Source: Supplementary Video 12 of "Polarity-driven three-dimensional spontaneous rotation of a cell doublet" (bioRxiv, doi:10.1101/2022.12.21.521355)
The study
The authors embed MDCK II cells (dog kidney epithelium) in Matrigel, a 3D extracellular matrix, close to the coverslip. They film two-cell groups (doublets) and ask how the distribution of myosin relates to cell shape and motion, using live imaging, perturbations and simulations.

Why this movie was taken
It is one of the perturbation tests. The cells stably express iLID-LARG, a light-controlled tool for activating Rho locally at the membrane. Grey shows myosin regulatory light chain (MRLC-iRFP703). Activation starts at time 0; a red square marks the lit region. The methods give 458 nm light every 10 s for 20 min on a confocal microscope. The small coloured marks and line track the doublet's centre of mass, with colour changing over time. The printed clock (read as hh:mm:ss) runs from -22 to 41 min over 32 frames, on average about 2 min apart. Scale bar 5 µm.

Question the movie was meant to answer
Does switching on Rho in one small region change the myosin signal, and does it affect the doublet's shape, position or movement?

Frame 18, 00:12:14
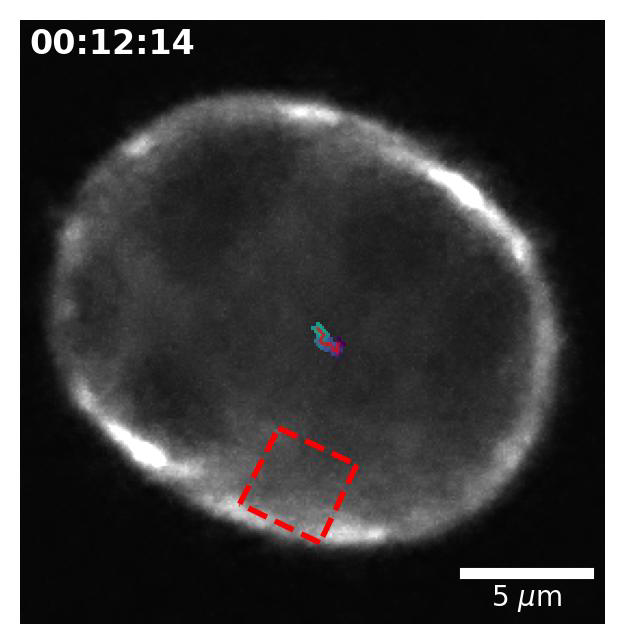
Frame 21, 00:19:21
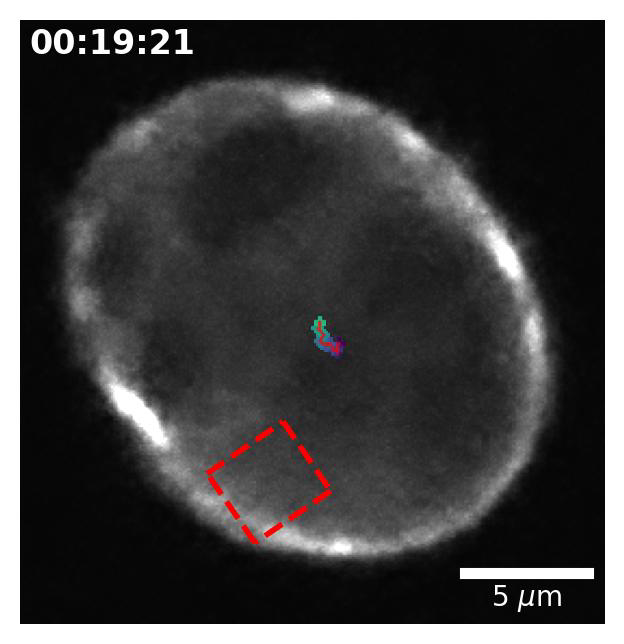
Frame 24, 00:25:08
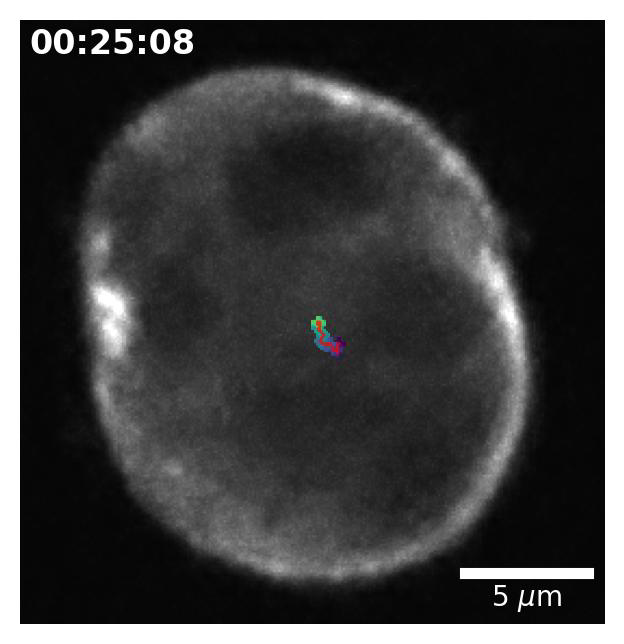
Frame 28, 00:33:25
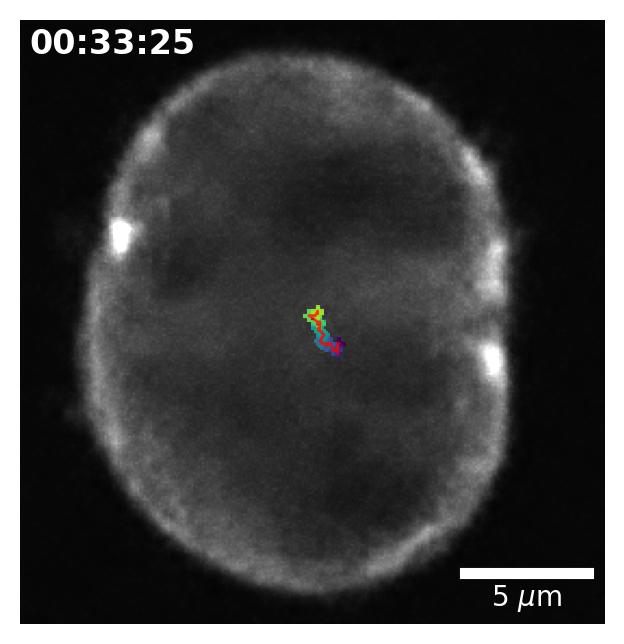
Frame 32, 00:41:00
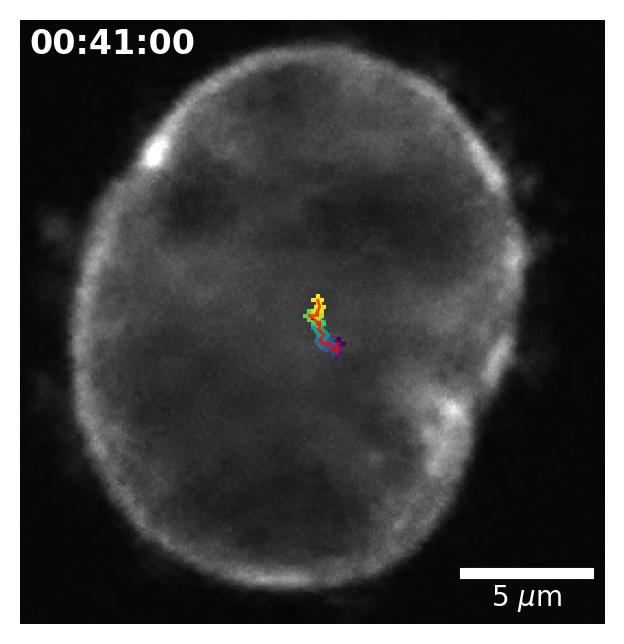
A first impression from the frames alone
Second handover, in the other cell and without light. From about 28 min the upper cell has a compact cluster at the contact end and a separate patch farther along the cortex that hardly moves. After 33:25 the cluster dims, the two join into a band by 37:33, and this condenses near the patch's lab-frame position by 39-41 min while the nucleus keeps turning. With the earlier event in the partner cell, this suggests step-like renewal of the rear myosin site, perhaps a stick-and-reseed cycle setting the pace of rotation. The pace-setting role is a guess.

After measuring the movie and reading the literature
Rear myosin cluster merges with a fixed patch
In one cell of one rotating pair, the bright myosin spot at the cell's back faded and joined a smaller myosin patch that had stayed almost still while the cell turned past it, and the joined spot became the new one at the back.

The tests that would decide this finding, volume stacks and an adhesion marker, do not exist for this movie. The one test of a pace-setting role came out against it, and a search for repeats found no clean one in three measurable doublets.

A pair of MDCK cells turns clockwise in the picture, and each carries a bright myosin cluster at its trailing end beside the cell contact. The question was whether the upper cell's cluster, after the light is off, is handed over to a separate patch ahead of it.

The event is there, once cleanly. From 28 to 41 min the patch stays at 227-233 degrees while the doublet axis turns about 35 degrees. The brightest point sits at 204-210 degrees in frames 26-29 and at 229 in frames 30-32. Cluster-zone signal falls from 1843 to 312 between frames 27 and 30 as patch-zone signal rises from 236 to 1321. Two spots, then a band, then one spot are seen directly. The patch is drawn about 1 um towards the cluster. A possible earlier hop at 25-29 min is less clean: an intermediate spot is present and a smoothed track shows an ordinary step.

The patch can be followed near 230 degrees in frames 11-32, while the axis turns about 128 degrees. This speaks against a rigid tilted band rolling through the plane but cannot exclude it. Other measurements are less kind: before the event the patch is not significant by shuffling (p=0.10), the global lag correlation is weak, and summed signal dips mid-event.

In SV7, nearly stationary patches occur in two of four doublets, but no clean hop does, and one cluster slides smoothly.

The best explanation, at about 50%, is that the cell slides over a patch anchored to matrix and its rear cluster fuses with it. Anchoring and fusion are inferred. Rotation does not lurch at the two events (5.6 and 4.7 degrees per frame, range 2.4-10.9), and the paper's turn count is smooth.

The paper prints this doublet before and after the merger but not during it, reports moving clusters and draws small ones converging on the main one. Its maps follow the rotation, which would hide lab-fixation. Fly follicle cells show the same logic with adhesion markers; 74% of their sliding adhesions merge with stationary ones. What remains is one clean event in one cell of a new system: a new case of a known kind, of modest interest.

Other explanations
1. Cortical flow carrying small patches back to the main cluster (drawn in Ext. Fig. 3f). In the cell's frame a lab-fixed patch moves rearward at about 0.4 um/min, within the paper's 0.1-1 um/min. Flow that matches rotation speed would look the same; the near-constant lab angle favours anchoring but does not prove it. About 20%.
2. One tilted myosin band crossing the focal plane. For: apparent single plane, the rotation axis drifts, the summed signal dips mid-event. Against: the patch keeps its lab angle over f11-32 while the axis turns about 128 deg; a rigid tilted band would turn too. About 18%.
3. Matrix feature that cells mark in turn. For: the partner's cluster stood there in f1-4. Against, as static fluorescence: the patch shifts about 1 um and brightens as the cluster arrives. About 7%; it may coexist with the main explanation.
4. After-effect of light. The box was about 125-175 deg of arc from the patch (estimated from its drawn position), light stopped at 20 min, and the patch was there in f11, just before light. No unlit period covers the same event. About 3%.
5. Scaling, bleaching or splice artefact: not supported in f27-31. About 2%.

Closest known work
Nearest, opened: PMC8610420, Drosophila follicle cells. Same: cells of a migrating epithelium, myosin light chain label, adhesions with actomyosin stationary on the matrix while the cell passes, a rear adhesion that slides with the trailing edge; 74% of sliding adhesions merge with at least one stationary adhesion. Differs: flat basal stress fibres with an adhesion marker at 10-20 s. What is left as new: a similar-looking fusion of myosin spots in a mammalian two-cell group in 3D gel, seen cleanly once and without an adhesion marker.
PMC9803321 (abstract only): surface model of a doublet. PMC3726642 and PMC6639384 (abstracts only): adhesion maturation and turnover. The journal version of the source was not found and so was not checked.

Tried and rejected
Global lag correlation: does not show lab-fixed patches; weak or negative at zero shift. Rotation lurching at hops: not found. The dark body does move 10 deg at the clean hop, but it also moves 16.5 and 9.6 deg in other steps and lies beside the cluster. Conserved transfer: not found. Smoothed ridge: the earlier hop does not stand out. SV7 d4 bright line at 40-48 deg: overlay at the scale bar, discarded. SV7 d3: segmentation failed. SV7 d1: branches near the main cluster look like merging but are not clean enough to count. The partner cell's cluster meeting the 315 deg patch in f14-18 is visible but was not measured as a handover, so it is not counted.

